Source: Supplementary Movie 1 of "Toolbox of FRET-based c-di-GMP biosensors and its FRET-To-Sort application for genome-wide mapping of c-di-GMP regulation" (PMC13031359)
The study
The authors build FRET biosensors for the bacterial second messenger c-di-GMP, use them in E. coli to look for genes that affect its level, and examine how flagella and motility relate to it.

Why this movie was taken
It is the untreated control for a test of an antibody against FliC, the flagellar filament protein; a companion movie shows antibody-treated cells. Wildtype E. coli were mixed with control (tethering) buffer without antibody for 20 min, and a 2 µl droplet was sealed between two coverslips with a 140 µm spacer. Single panel, grey-scale phase contrast, 10x objective, no fluorescence shown. The focus is at the centre of the droplet, away from the surfaces. Acquired at 50 frames per second for 40 s with 1 ms exposure; the file has 249 frames, so it is probably subsampled (about 0.16 s per frame). The printed clock runs from 00:00 to 00:39, read as min:s. Scale bar 70 µm.

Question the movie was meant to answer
What movement, if any, do cells show in buffer without the antibody?

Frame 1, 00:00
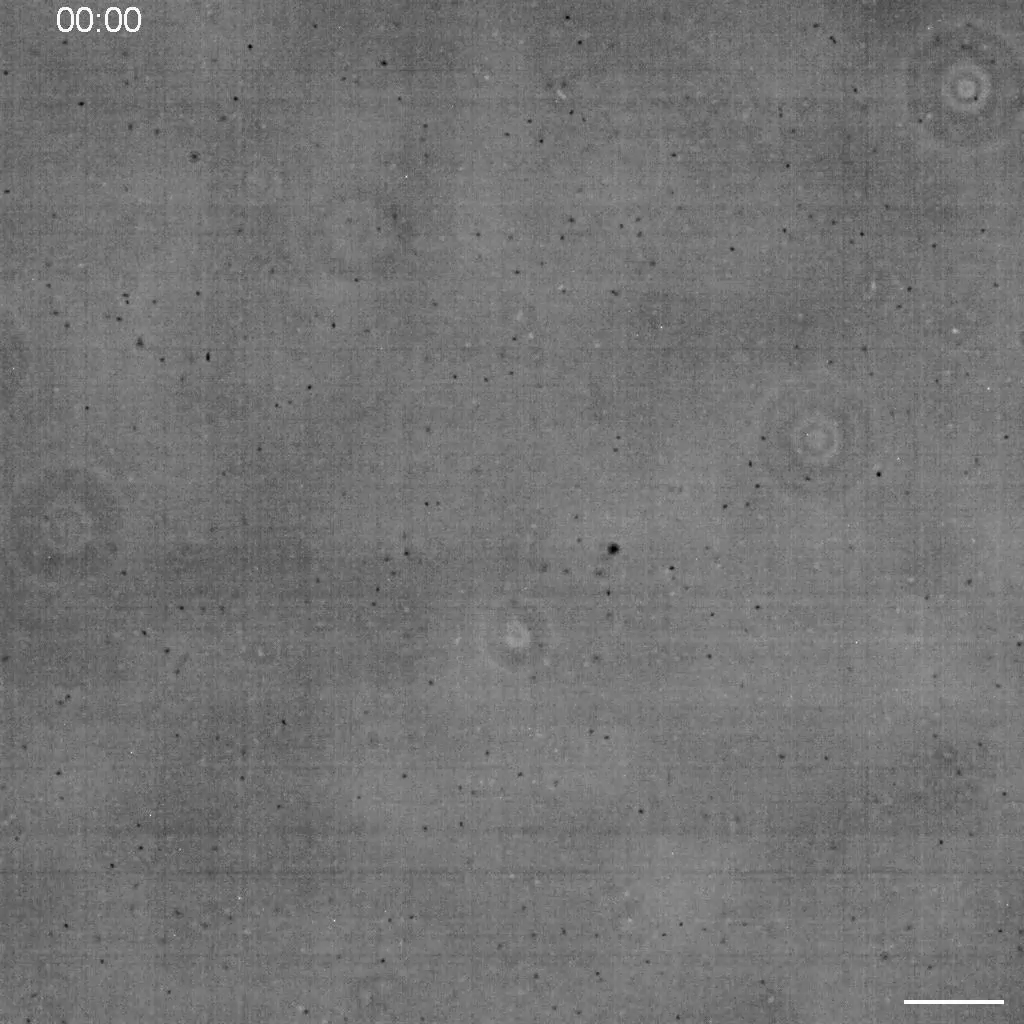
Each small dark speck is probably a single E. coli cell, a rod about 2 µm long that phase contrast darkens against the buffer. Wildtype E. coli typically carries several flagella, each a helical filament of thousands of FliC subunits joined by a flexible hook to a rotary motor in the envelope, powered by proton flow into the cell. From other work, counterclockwise rotation bundles the filaments and drives a run at roughly 20-30 µm/s, while a clockwise switch in one or more motors loosens the bundle and the cell tumbles to a new heading. High c-di-GMP slows swimming through YcgR, which binds the messenger and acts on the motor. The filaments themselves are too thin to see here, so their action must be read from cell movement. An antibody against FliC could crosslink filaments and jam the bundle; this control asks how cells move without it.

At the start, the cells are dispersed through the fluid, mostly as separate specks without obvious large clumps, and the fainter ones probably lie above or below the focal plane. The few larger dark bodies could be small aggregates or debris. With a 1 ms exposure even a fast swimmer is frozen, so this frame cannot separate swimming from Brownian jiggling or drift.

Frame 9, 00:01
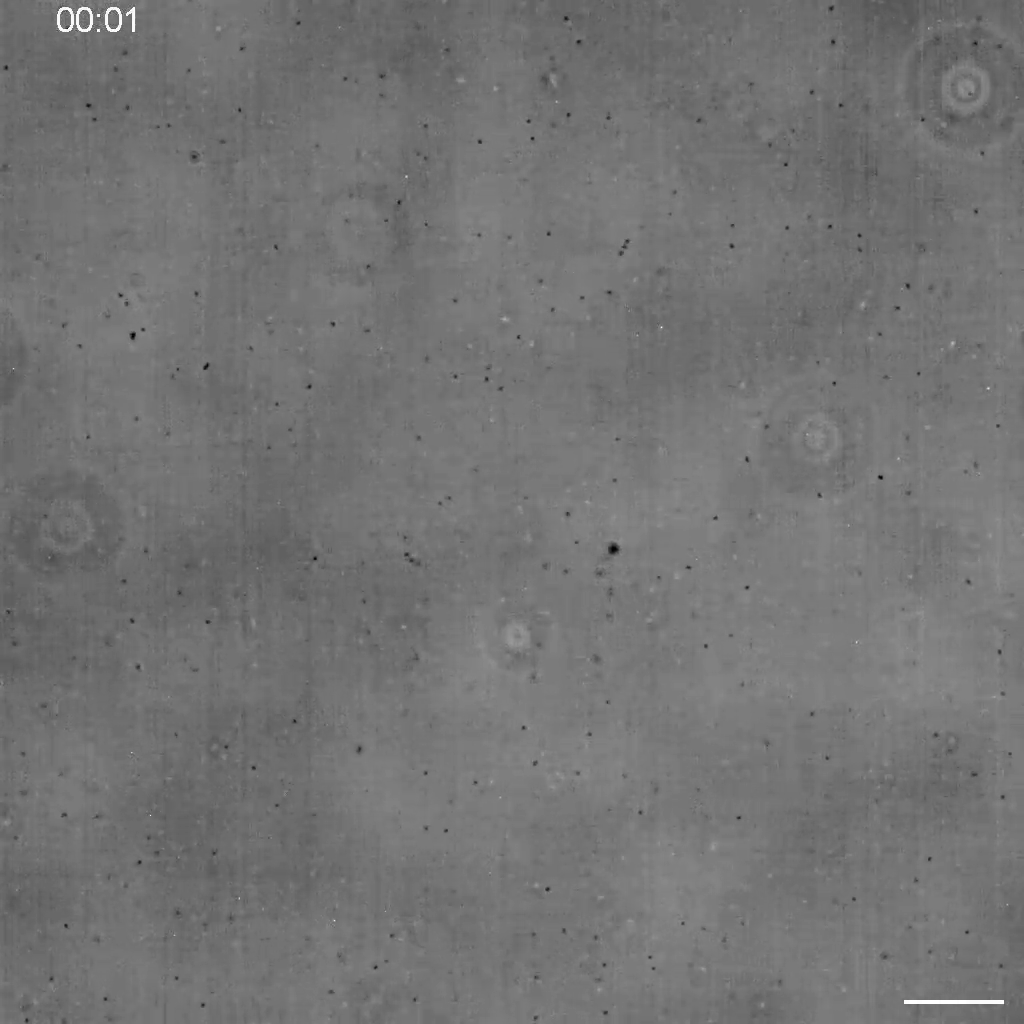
Many cells are swimming, so their flagellar motors must be turning. In this first interval of about 1.3 s, roughly four in ten of the specks that can be followed travel faster than 8 µm/s, typically at about 13 µm/s, and the fastest cover more than 30 µm at about 25 µm/s. Their headings point in all directions. Diffusion would move a cell this size only a micrometre or two in that time, and flow would carry neighbours the same way, so bundled, rotating filaments are the best explanation. These are speeds in the focal plane only, so a cell climbing or diving looks slower than it is, which could also explain why some specks fade or newly sharpen.

About a third of the specks, including the largest dark body, hardly shift. They could be cells with few or stopped flagella, or debris, so not every speck should be counted as a cell. I cannot identify a clear tumble yet; little more than a second is short for one.

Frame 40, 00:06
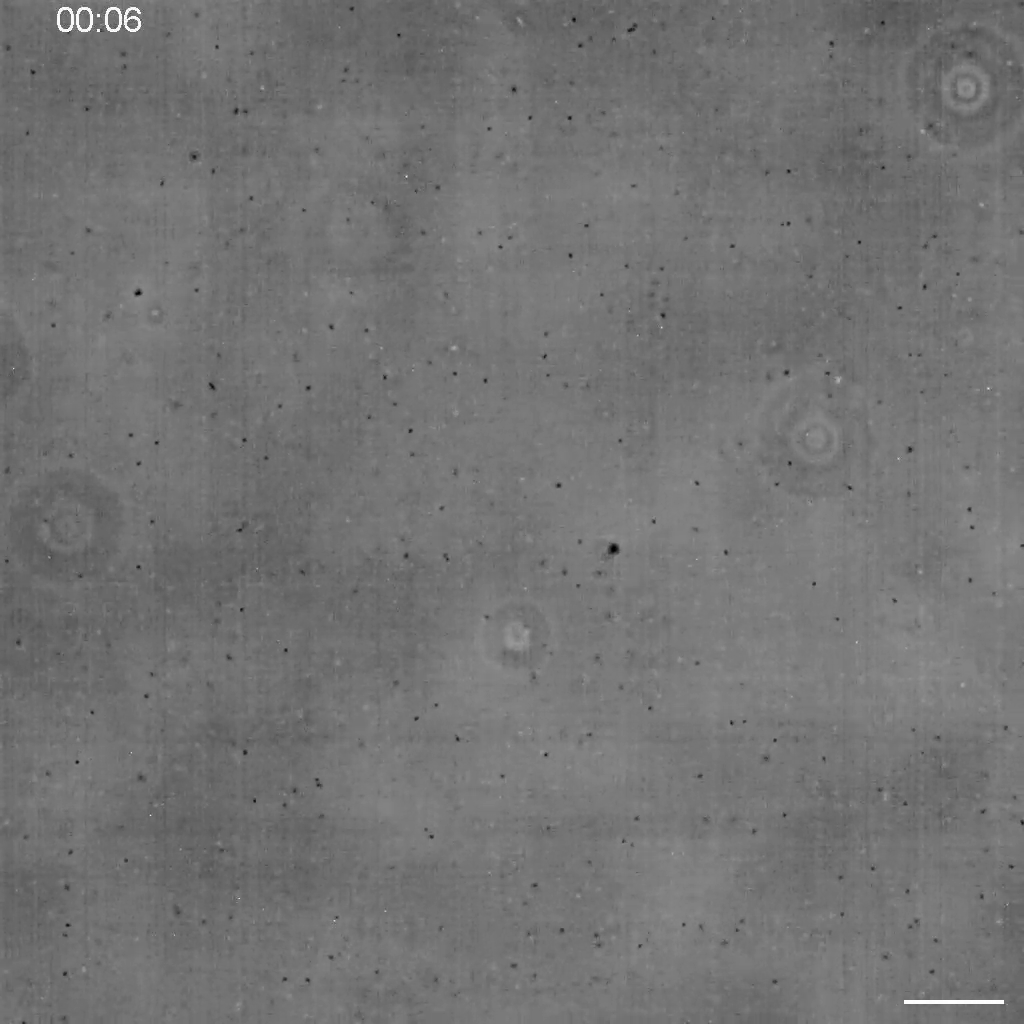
Swimming persists for the full five seconds, so motors in many cells keep turning and pushing the cells through the fluid. The fastest cover about 100 µm in 4 to 5 s, close to 25 µm/s. Two larger, darker bodies advance at about 6 to 7 µm/s on widely different headings, covering roughly 30 and 37 µm. A third, about 55 µm from one of them, goes nearly the opposite way at about 3 µm/s, which argues against bulk flow. Some of the dark bodies I first suggested were aggregates or debris therefore swim, and may be long predivisional cells or small motile clusters.

The first sharp turns appear. One dark swimmer, running at about 12 µm/s, changes course by roughly 100° within about 0.3 s, runs on, and about 3 s later doubles back almost on its own path. Rotational diffusion is too slow to do that, so these are probably tumbles, in which a motor switches to clockwise, the bundle loosens and a new run begins, though the filaments are not seen.

About a third of the specks end within a few micrometres of where they began, as expected from Brownian motion of cells that are not propelling themselves. The largest body does not shift at all, so it is more likely fixed debris. Cells show no progressive clumping.

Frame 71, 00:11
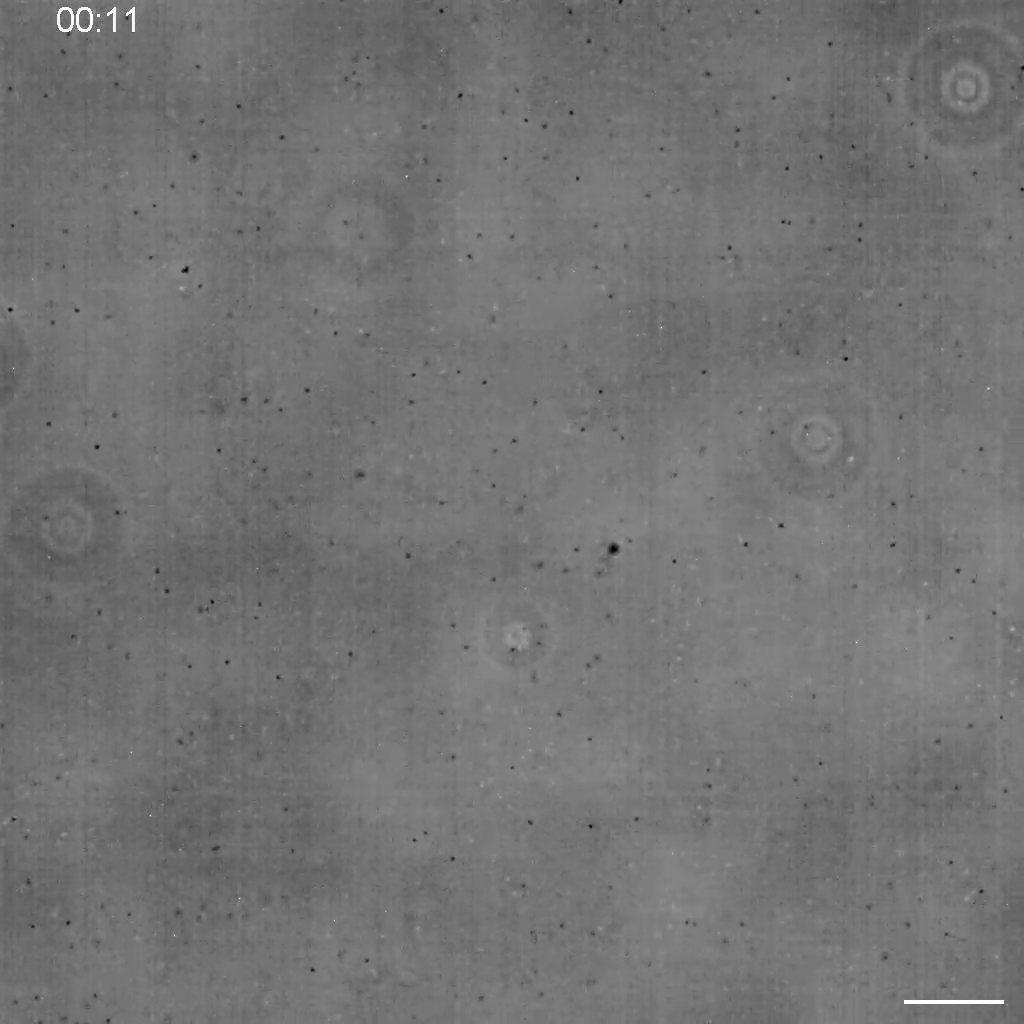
Swimming continues without visible slowing, so the motors still turn after about 11 s of observation; the share of swimmers and their typical speed, about 13 µm/s, match those of the previous interval. One large, dark body followed earlier, which curved gradually onto a new heading before this interval, now keeps an almost straight path. It covers about 37 µm in even steps, or roughly 7 µm/s, while a cell-like speck about 100 µm away shifts only about 5 µm and others 1 to 2 µm. That contrast favours self-propulsion over flow.

In other work, a single wildtype cell runs for about a second between tumbles (PMC12173490), and longer cells hold their heading longer (PMC5435708). A heading held this long fits a long predivisional cell or a few joined cells, though a smooth-swimming single cell is also possible. Other cells do turn: another dark swimmer, at about 8 s, swings through more than 90° within a second and then runs on, and a smaller one bends its path sharply by about 70 to 90° at about 11 s without losing its sharp focus. These are probably tumbles.

Loose groups form and disperse within a second or so, so cells are passing one another rather than sticking. A few specks do not move at all, not even by Brownian jiggling, and are probably debris.

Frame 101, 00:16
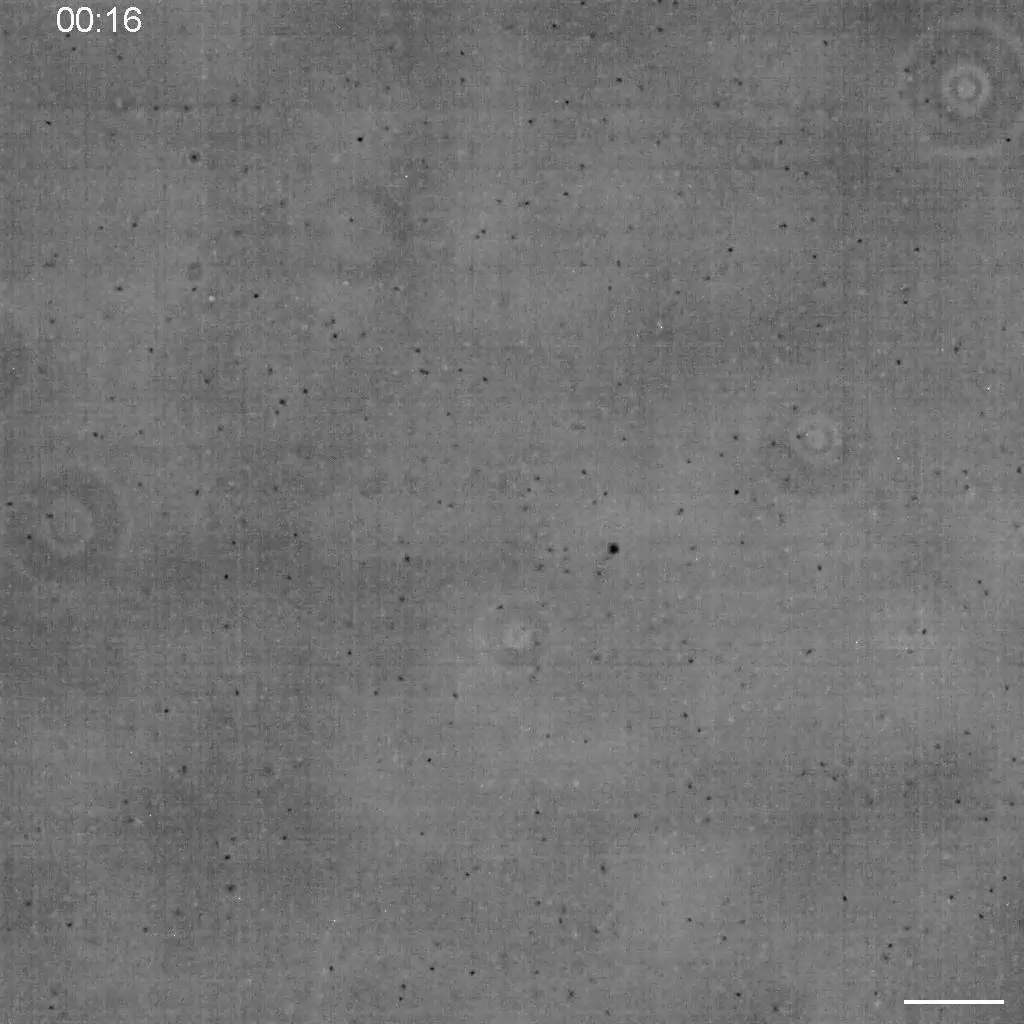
Swimming continues through about 16 s, and this interval shows that bodies probably move in depth as well as across the field. One body left of centre starts as a blurred grey spot, sharpens to dark, briefly becomes a small ring, darkens again with a bright surround and then spreads into a faint ring, while shifting only about 10 µm sideways. In phase contrast that sequence indicates passage through focus, probably with the body tilting as it goes. A single E. coli cell sinks far too slowly to do this in about 4 s, so propulsion is the likelier cause, although a small motile cluster is possible. Another large body, up and to its left, blurs with a sideways shift of only about 7 µm, probably for the same reason. Speeds measured in the plane therefore underestimate true swimming speed.

A smaller cell barely moves at first, then advances to cover about 20 µm in all, perhaps as its bundle re-forms or its path tilts into the plane. At about 15 s another cell turns by roughly 85° within half a second and runs on at a similar pace, which looks like a tumble between two runs. No clumps are growing.

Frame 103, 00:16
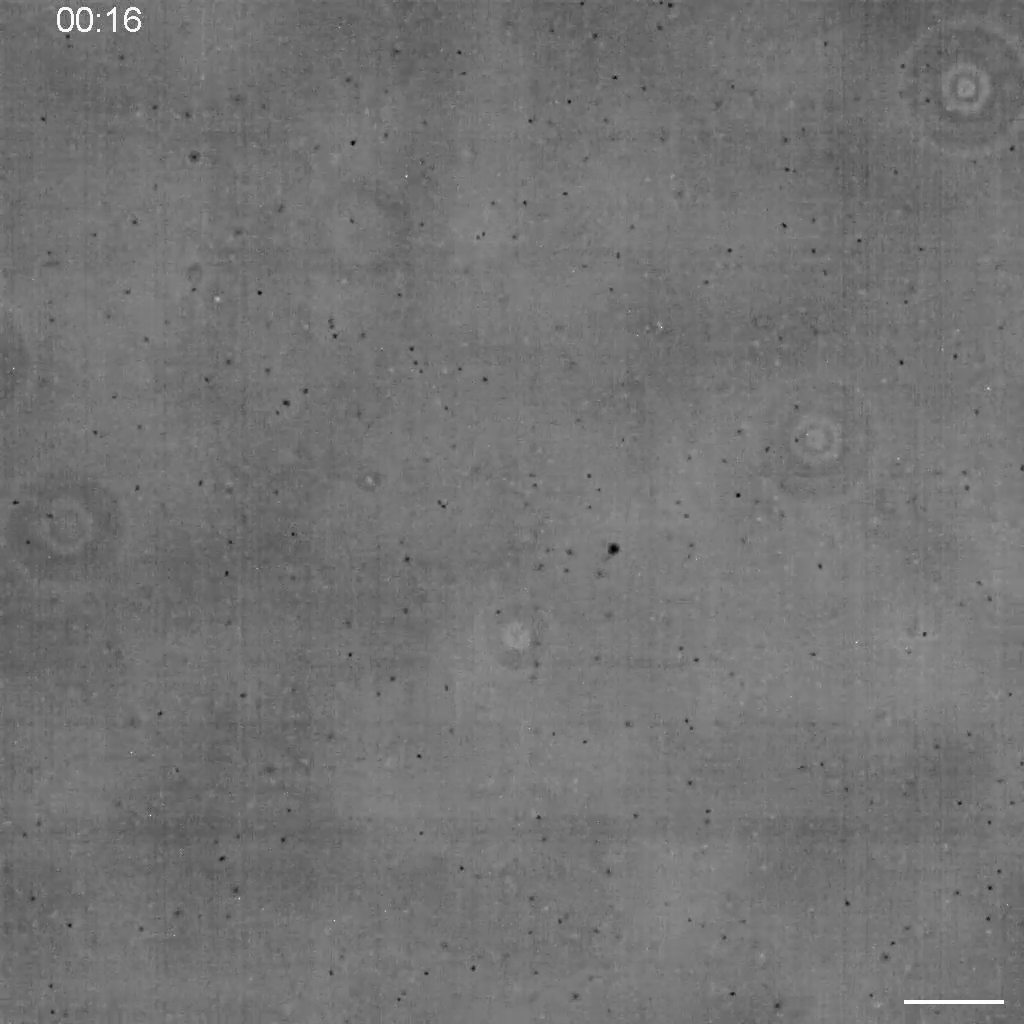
Many flagellar bundles are driving runs at ordinary E. coli speeds, which this short interval of about 0.3 s, assuming the estimated frame spacing, makes easy to see because cells can be matched before they cross. Several cells in the lower left cover about 7 to 8 µm in two similar steps, or roughly 21 to 26 µm/s. Others move about 4 to 6 µm, or 12 to 18 µm/s, on differing headings, including opposite ones. These match the speeds seen since the start, so the motors are holding their output in this buffer.

Other cell-like specks nearby shift by no more than about 1 to 2 µm, so they may lack working bundles or be swimming mostly in depth. The body left of centre that spread into a faint ring just before now gains a bright core and dark rim, as expected of a cell or small cluster still moving through depth. No growing clumps appear, and 0.3 s is too short to catch many tumbles.

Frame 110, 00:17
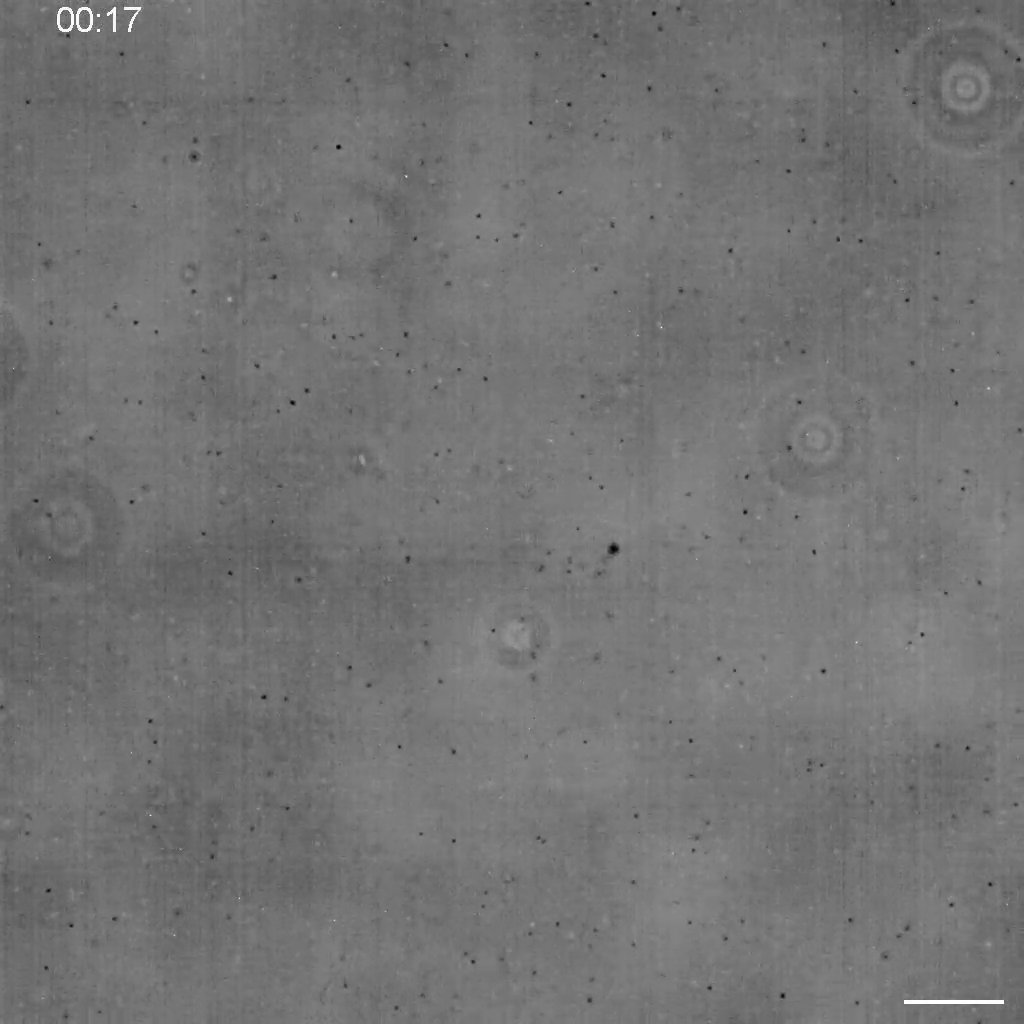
Several cells keep their flagellar bundles driving one steady run for this whole interval, about 1.1 s at the estimated frame spacing. In the lower left, two neighbours swim up-left on roughly similar headings, covering about 17 and 19 µm. Two others there head nearly the opposite way, each covering about 15 µm. That is roughly 13 to 17 µm/s, in even steps without a visible pause or sharp turn. A run of a second or more fits wildtype E. coli, whose run lengths vary widely, so it does not show that tumbling is suppressed.

Among these swimmers, one dark cell shifts only 2 to 3 µm and two others creep about 8 µm, probably with weak, absent or poorly bundled flagella, or while swimming partly in depth. The bright-cored body left of centre, noted just before, also travels about 14 µm, which strengthens the case that it is self-propelled. No growing clumps appear.

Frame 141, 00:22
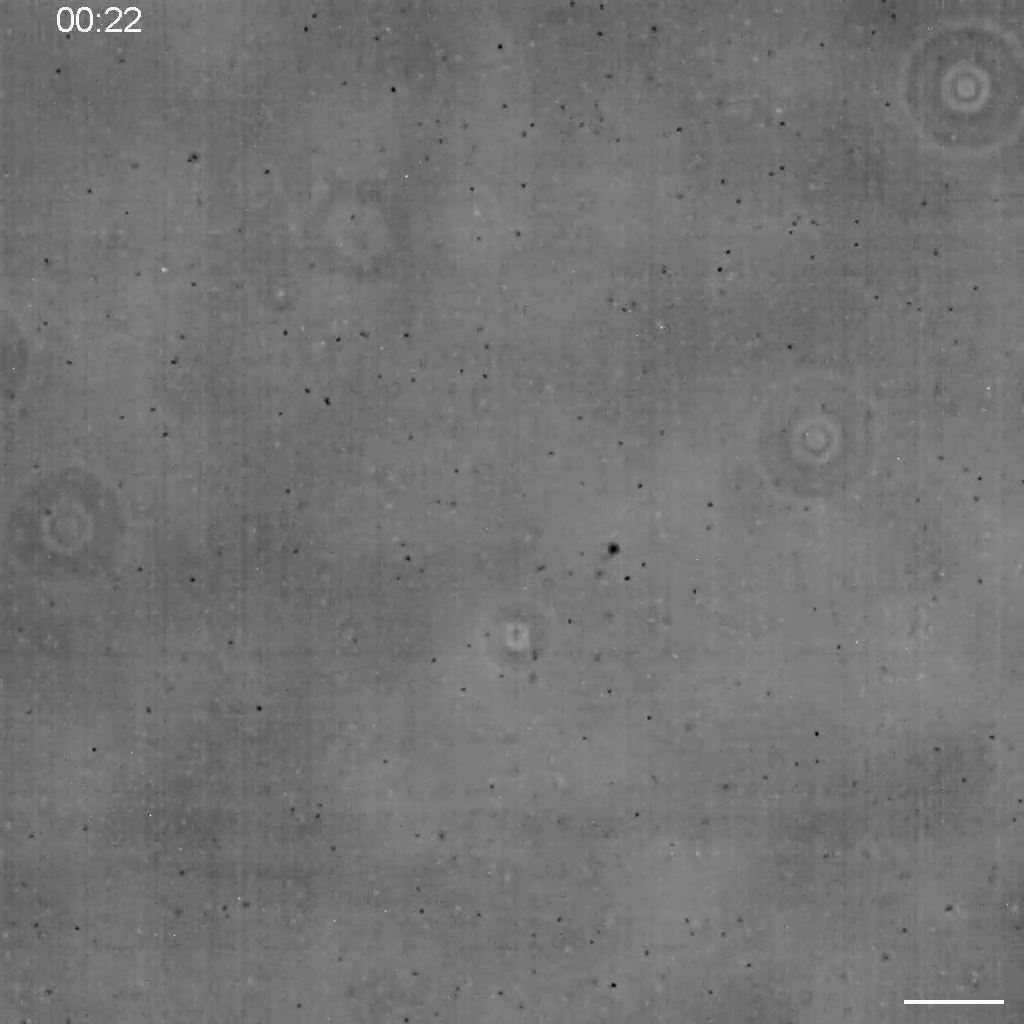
The flagellar motors still work after 22 s, and some bundles keep cells travelling for this whole interval of about 5 s. One cell in the lower left covers about 75 µm, or roughly 15 µm/s, on a gently bending path, losing contrast near the end as if leaving the focal plane. Another in the upper left goes about 55 µm on a nearly straight diagonal, and the fastest there covers about 95 µm.

Two kinds of turning show. A long dark body up and left of centre heads toward a nearly stationary speck, overlaps it in projection for about a second and then leaves on a course that bends gradually, covering only about 25 µm overall. A bend spread over two to three seconds is not a tumble; it fits slow curving, perhaps helped by the close approach, though the two may have been at different depths. Other cells turn abruptly: one dark swimmer stops its downward run at about 21 s and sets off nearly the other way within about half a second, which is probably a tumble.

The long body and the speck separate, so filaments show no sign of sticking cells together here.

